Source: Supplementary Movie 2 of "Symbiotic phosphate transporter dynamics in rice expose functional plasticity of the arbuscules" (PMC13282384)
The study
The authors image living rice roots colonised by arbuscular mycorrhizal fungi. The fungus forms transient branched structures, arbuscules, inside root cortical cells, each enveloped by a plant-made peri-arbuscular membrane. They ask when and where the rice symbiotic phosphate transporter PT11 is present at this membrane.

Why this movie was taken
To follow PT11 over time in the same cells, rather than in snapshots. A rice line co-expressing pSCAMP:eGFP-SCAMP and pPT11:PT11-mRFP1 was grown with Rhizophagus irregularis in an AMSlide chamber and imaged non-invasively by confocal microscopy. Green is eGFP-SCAMP, used as a general marker of the peri-arbuscular membrane; it can also label the plasma membrane and small spots. Magenta is PT11-mRFP1; autofluorescence may also appear in this channel (stated for the companion movies). The fungus itself carries no label. Single panel, maximum intensity projections, imaged every 2 h; printed clock 0 to 46 hours. The printed scale bar is 20 µm (the supplement's text says 10 µm).

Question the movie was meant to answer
When and where, if at all, is PT11-mRFP1 detected relative to eGFP-SCAMP, and does either signal change over time?

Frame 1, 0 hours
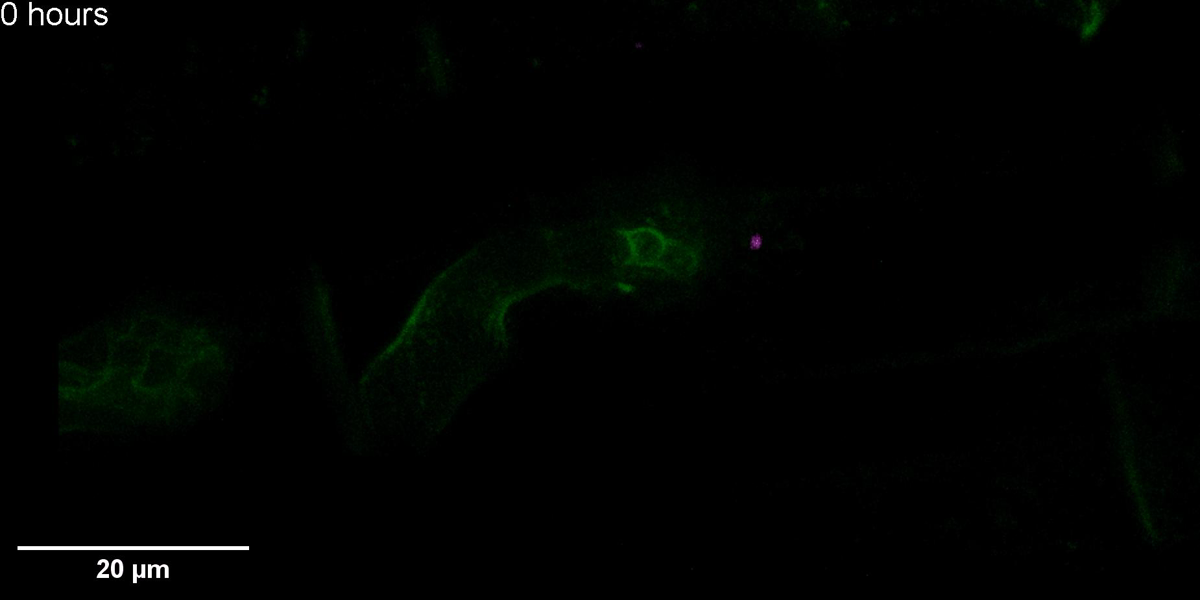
The system is a rice root cortex hosting *Rhizophagus irregularis*. When a hypha enters a cortical cell and branches into an arbuscule, the cell stays alive and wraps each branch in newly made membrane, keeping the fungus outside its cytoplasm. Across this peri-arbuscular membrane, PT11 is known to import phosphate released by the fungus. The pPT11 fusion reports both whether the cell makes the transporter and where it sends it, while eGFP-SCAMP shows host membrane whether or not PT11 is present. Arbuscules last only days, so 46 hours could cover a good part of one's life.

At 0 hours the host has already laid down SCAMP-labelled membrane. It outlines a broad, curved tube ending in a few small, brighter loops, probably membrane around a thick hypha or trunk starting to branch, although the fungus itself is unlabelled. A second structure, cut off by the field edge, has a network of loops around dark spaces, consistent with membrane around several fungal branches. Straight faint lines are probably plasma membrane at cell borders. PT11-mRFP1 is not detectable along either structure; the compact spot beyond the tube's tip follows no membrane and could be autofluorescence. The membrane therefore appears to be in place without detectable PT11, perhaps because these arbuscules are young.

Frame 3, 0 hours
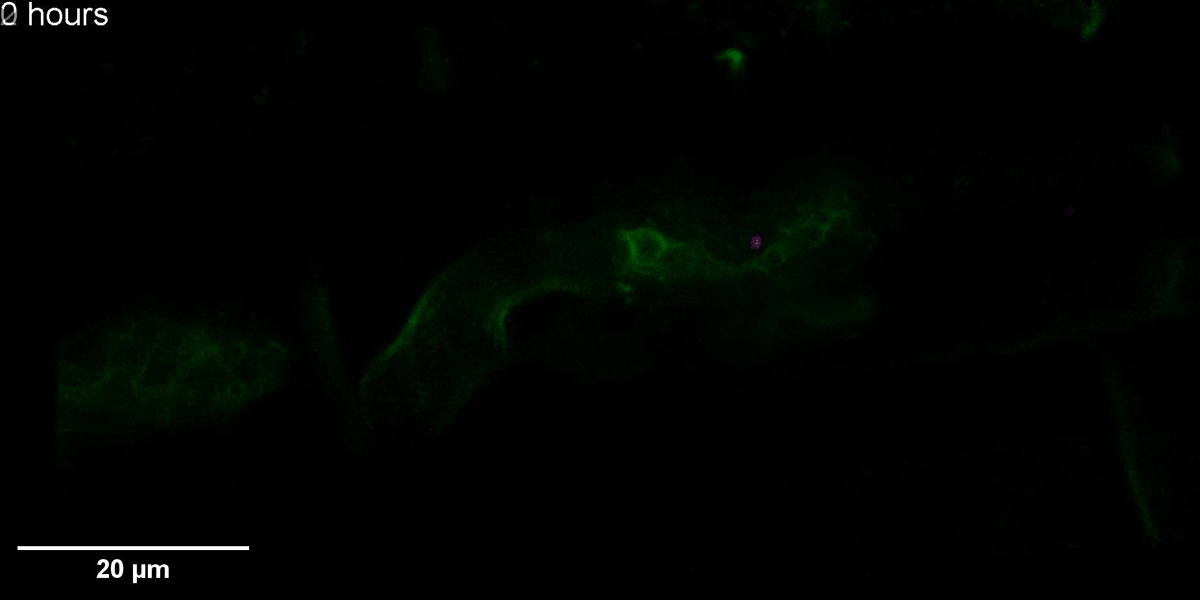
The host cells are rapidly adding membrane, probably around fungal branches that are still growing. Beyond the former tip of the tube, SCAMP-labelled membrane now continues as a chain of small loops, with a fainter lobe alongside, reaching roughly 14 µm further by the printed bar. The network in the other structure has also advanced, by about 5 µm, toward the nearby cell border. The overlapping clock digits show this is a blend of 0 and 2 hours, so the extension took up to 2 hours and brightness is not yet comparable.

The loops are narrower than the tube, as expected if a thick trunk is dividing into finer branches. Each branch needs new membrane, probably supplied by directed exocytosis. A focus shift is a less likely explanation, because the cell borders and the first bright loop stay in place.

PT11-mRFP1 remains undetectable on both old and new membrane. The compact spot is dimmer and belongs to the 0-hour image in this blend, so it says nothing about transporter on the new membrane; autofluorescence or a moving compartment could both explain it.

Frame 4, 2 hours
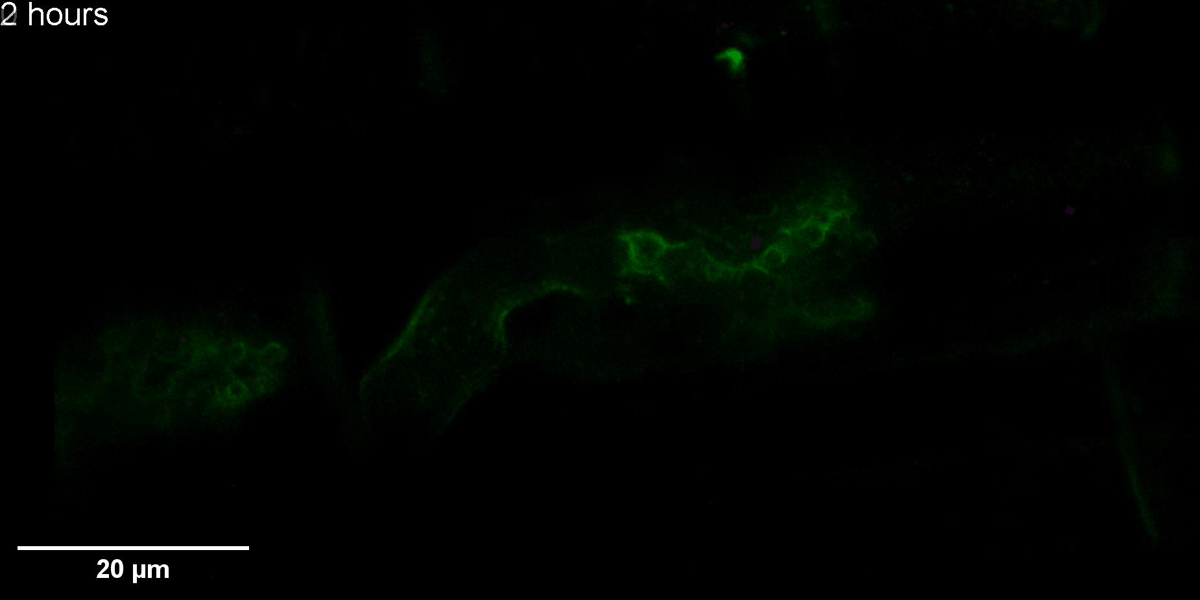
By 2 hours the host membrane has followed the fungus forward, and the extension reported last time holds. As the blend resolves, the chain beyond the trunk sharpens without advancing further. Its individual SCAMP loops are about 2 µm across, against roughly 3 µm for the loop at the trunk's end, which fits successively finer branches each wrapped in their own membrane. In the neighbouring structure, crisp loops now cluster at the end facing the cell border while those behind look fainter. Branches may be growing at that end, though a slight shift in imaged depth could also explain it.

PT11-mRFP1 is still undetectable on either membrane, so several micrometres of new membrane have formed without visible transporter. The compact PT11-channel spot is fading out with the 0-hour image, so it does not persist through this growth step.

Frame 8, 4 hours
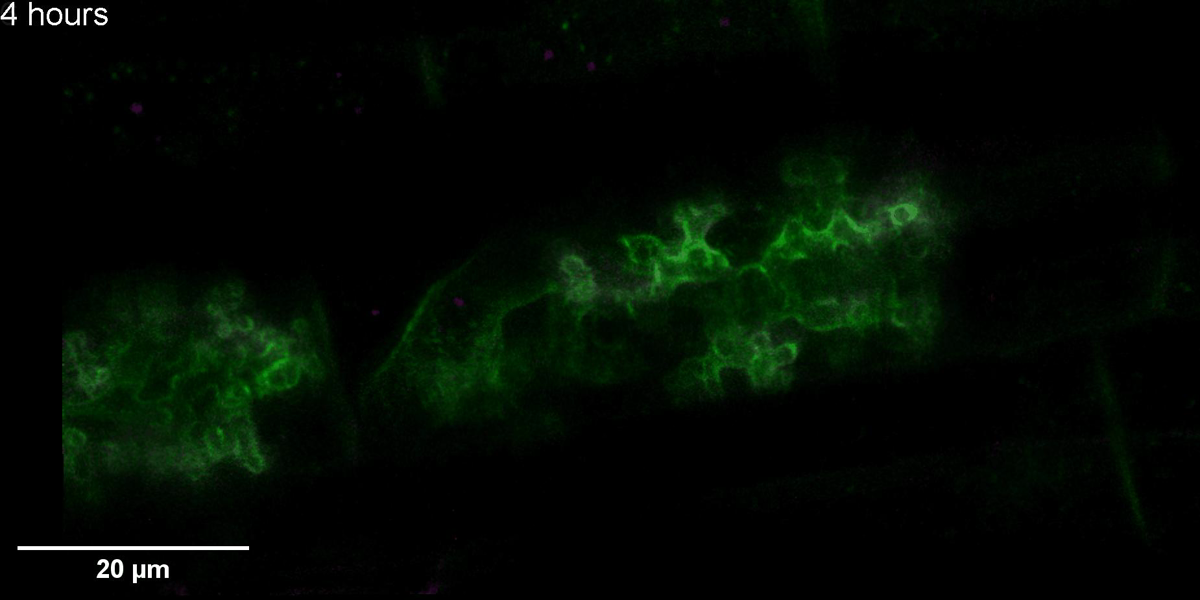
The host cell now appears to be putting PT11 into the peri-arbuscular membrane, selectively around fine branches. In two hours the arbuscule has become bushier: SCAMP-lined loops extend about 7 µm beyond the former tip, a new cluster has formed on the lower flank, and lobes have sprouted beside the trunk's end. The neighbouring arbuscule has also filled out toward its cell's edges.

For the first time PT11-mRFP1 overlaps SCAMP, on the loop at the tip, the flank cluster, the loops by the trunk's end and parts of the neighbour. The trunk and much of the older chain still show mainly SCAMP, with only a faint PT11 trace along the chain. Because some of the brightest SCAMP membrane has little PT11, simple bleed-through is unlikely, and autofluorescence would not be expected to trace loops.

This fits PT11 synthesis starting once branching is under way, with fresh transporter probably delivered where exocytosis is building new membrane. The diffuse PT11 haze near these branches could be transporter in transit or out-of-focus membrane. Scattered PT11-channel spots elsewhere follow no membrane and are probably autofluorescence.

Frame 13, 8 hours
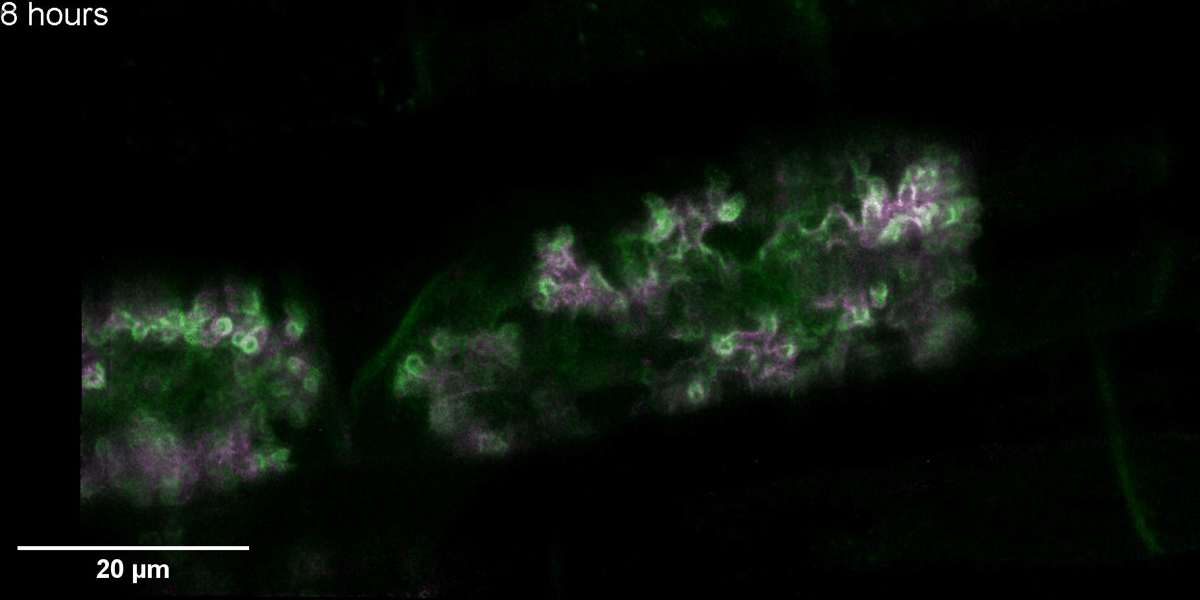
The arbuscule has shifted from lengthening to filling in, and its host cell is loading PT11 onto most of the fine-branch membrane. Its far front advanced only about 4 µm in four hours, while new looped clusters formed along both flanks and beside the cell's near end, where SCAMP had been diffuse. PT11-mRFP1 rose through both two-hour steps and now marks nearly every fine-branch cluster, in the neighbouring arbuscule too. The core of each structure, probably around trunks, still shows mainly SCAMP.

A finer order is appearing: many rounded loops at branch ends are SCAMP-rich, while the membrane just behind them is PT11-rich. Part of the older wavy chain has also gained PT11. This revises my suggestion that PT11 arrives with the newest membrane: SCAMP-labelled membrane may come first and PT11 accumulate shortly after, by later delivery or lateral spread. SCAMP retrieval from maturing branches could also shift the balance, and overlapping depths in the projection limit certainty.

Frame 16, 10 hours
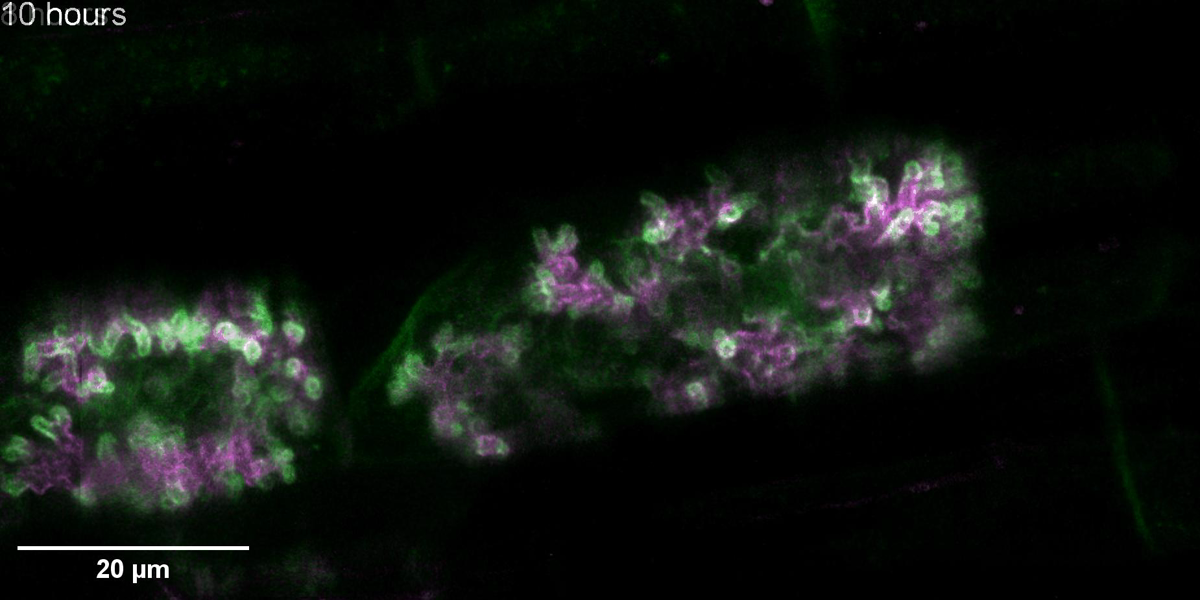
The arbuscule has almost stopped expanding, with its far front within about 1 µm of its 8-hour position, but the host keeps enriching its fine-branch membrane in PT11. PT11-mRFP1 strengthens in clusters along both flanks, at the far end and in the neighbour. The trunk regions remain mainly SCAMP. More of the neighbouring arbuscule is visible only because the imaged area shifted, so its apparent extension is not growth.

The order along branches is now clearer. Finger-like ends, one about 3 µm long in the neighbour, are lined by SCAMP, while the membrane they rise from forms a PT11-rich mesh with little SCAMP. Several rounded loops have become short fingers, as expected if branch tips are still elongating locally. SCAMP is probably concentrated where exocytosis adds membrane, with PT11 accumulating behind. PT11 exclusion from tips, or SCAMP retrieval from older membrane, could produce the same pattern. Some loops now carry both markers, which favours gradual conversion, although overlapping depths and residual 8-hour signal could mimic this.

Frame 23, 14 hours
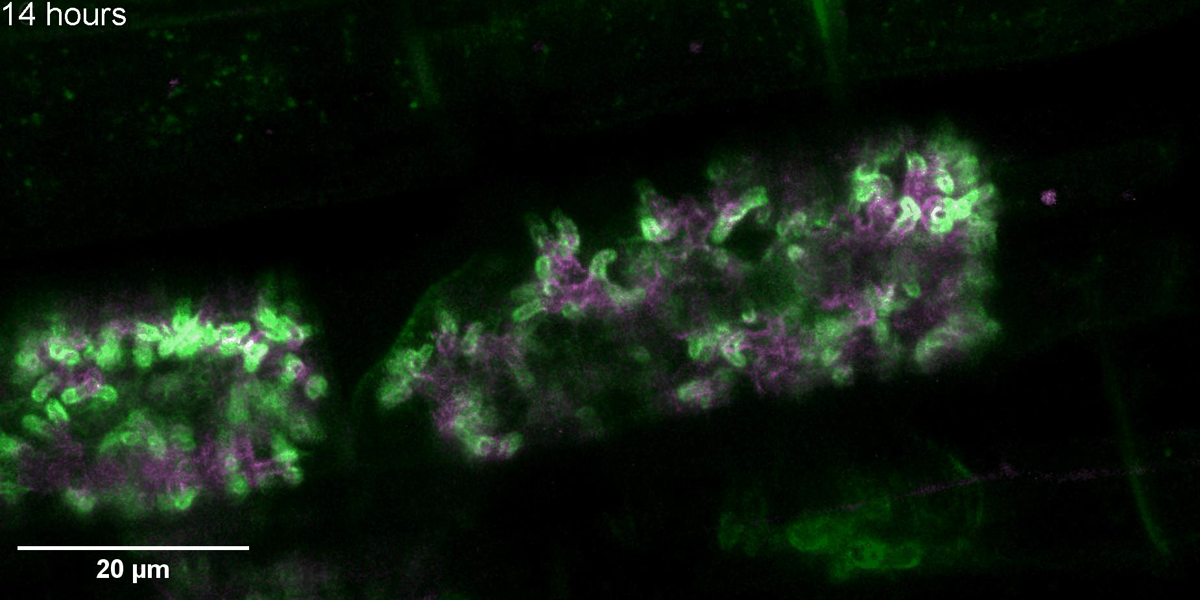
The host is still remodelling the two arbuscules after overall expansion has nearly stopped (the far front gained only about 1 µm): branch ends lengthen while PT11 stays mainly behind them. Several SCAMP-lined loops have become fingers, some straight or hooked and 3-5 µm long, and SCAMP strengthens there, as expected if exocytosis still adds membrane.

PT11-mRFP1 stays strong to 12 hours, then dips by 14 in both arbuscules, by roughly a fifth to a third in the meshes. Slower delivery, turnover, bleaching or depth could explain a dip of this size. Ends that carried both markers now look mainly SCAMP, which weakens my gradual-conversion idea and favours continued tip addition or PT11 exclusion.

In a third cell, diffuse SCAMP at 12 hours becomes looped membrane about 14 µm across by 14, with fainter loops further out and no detectable PT11. It probably marks a new arbuscule repeating the SCAMP-first order, unless it drifted into the imaged depth, since SCAMP spots in another cell also became clearer. A thin, straight PT11-channel line, brightest at 12 hours, runs past this arbuscule and across the cell border without SCAMP, so it is probably an autofluorescing wall or a hypha between cells, not transporter on this membrane.

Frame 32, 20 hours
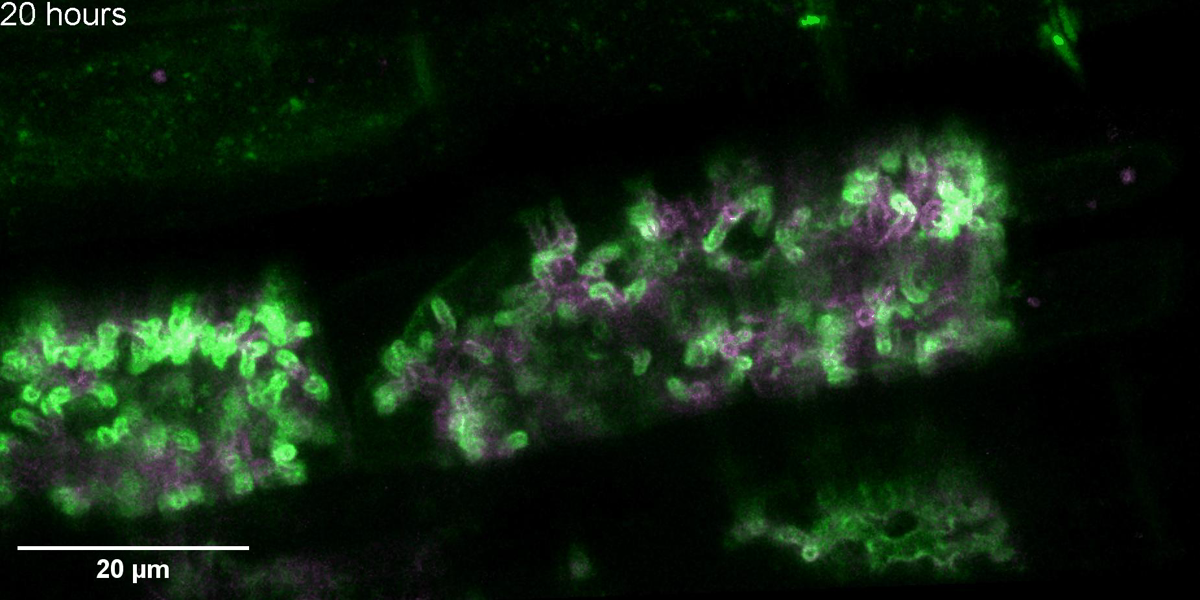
The host has begun loading PT11 into the third arbuscule while the two older ones sit near a plateau. Its SCAMP-lined membrane grew from about 14 to 25 µm across and became a lobed network around a dark gap, perhaps a trunk. PT11-mRFP1 is undetectable at 16 hours, appears faintly along its loops at 18, and by 20 overlaps SCAMP across much of the network. This repeats the SCAMP-first order many hours later in the same root, with about 4 hours between clear SCAMP loops and first PT11, so PT11 onset appears to follow each arbuscule's own stage. A shift in imaged depth could affect the exact timing, since a nearby cell border fades after 16 hours.

The older arbuscules keep their outlines (front within about 1 µm) and many of the same fingers, so branch growth has slowed, though a few ends still lengthen or appear. SCAMP strengthens, especially in the neighbour. After its dip at 14 hours PT11 holds nearly level in both, easing only slightly in the neighbour; it looks weaker mainly because SCAMP has brightened around it. The transporter therefore stays on the membrane of these mature arbuscules, and neither shows visible collapse.

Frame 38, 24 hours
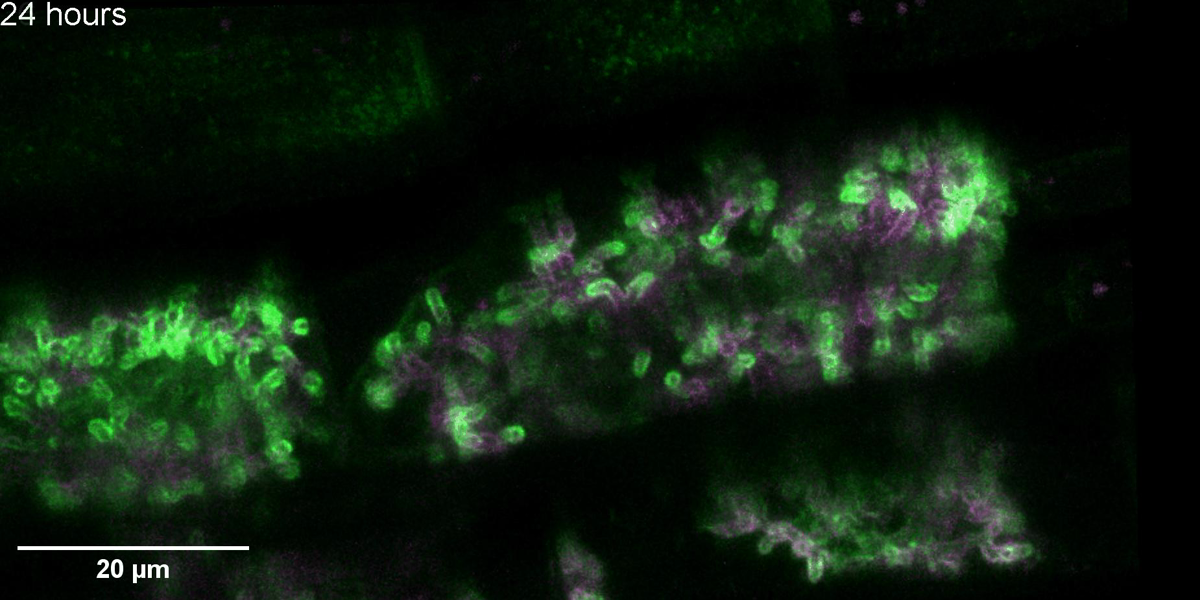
The third arbuscule's host cell is now clearly loading PT11 while its branches spread. By 22 hours PT11-mRFP1 strengthens toward one end, and by 24 hours it overlaps SCAMP on branches at both ends, leaving the middle richer in SCAMP. The arbuscule lengthens from about 24 to 29 µm, and small loops and fingers appear along its outer edge. This strengthens the SCAMP-first, then PT11 order. Unlike the older arbuscules, many of its branch ends carry both markers, perhaps because delivery is strong at this stage, although overlapping depths could contribute. A nearby cluster cut off by the field edge also becomes clear with both markers, by growth or by drift into the imaged depth.

The older arbuscules keep their outlines and most fingers, so they look stable rather than collapsing, but their PT11 now differs. The neighbour's PT11 falls by about a third, together with its SCAMP, while the large arbuscule's PT11 is unchanged at 22 hours and drops only slightly by 24. PT11 rising in one cell as it falls in another argues against a field-wide loss of detection, but local bleaching and depth changes remain possible.

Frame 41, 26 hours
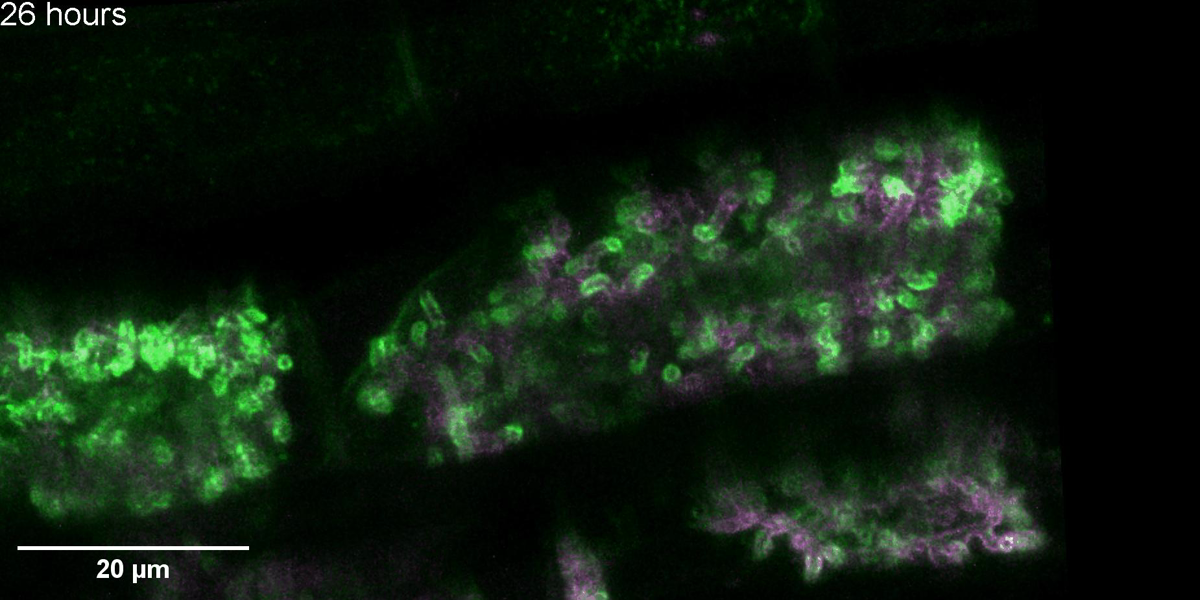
The two ends of the arbuscule cycle may now be showing side by side: the third arbuscule's host cell shifts its membrane further toward PT11, while the neighbouring arbuscule may be starting to contract. In the third arbuscule, PT11-mRFP1 strengthens and spreads inward from the far end into the mesh, and SCAMP fades in the formerly SCAMP-rich middle. Its length barely changes (about 29 to 30 µm), so PT11 loading continues as expansion slows, as in the first arbuscule around 8 hours.

In the neighbour, many separate rings and fingers give way to dense SCAMP clumps and its end withdraws about 2.5 µm from the cell border, yet its PT11 is hardly lower than at 24 hours. Branches packing together at the start of collapse could explain this, but its opposite flank moves outward about 1 µm, so a tilt or depth change is equally plausible.

The large arbuscule between them keeps its outline, most fingers and clear PT11 meshes, with total PT11 almost unchanged, so collapse is not evident there.

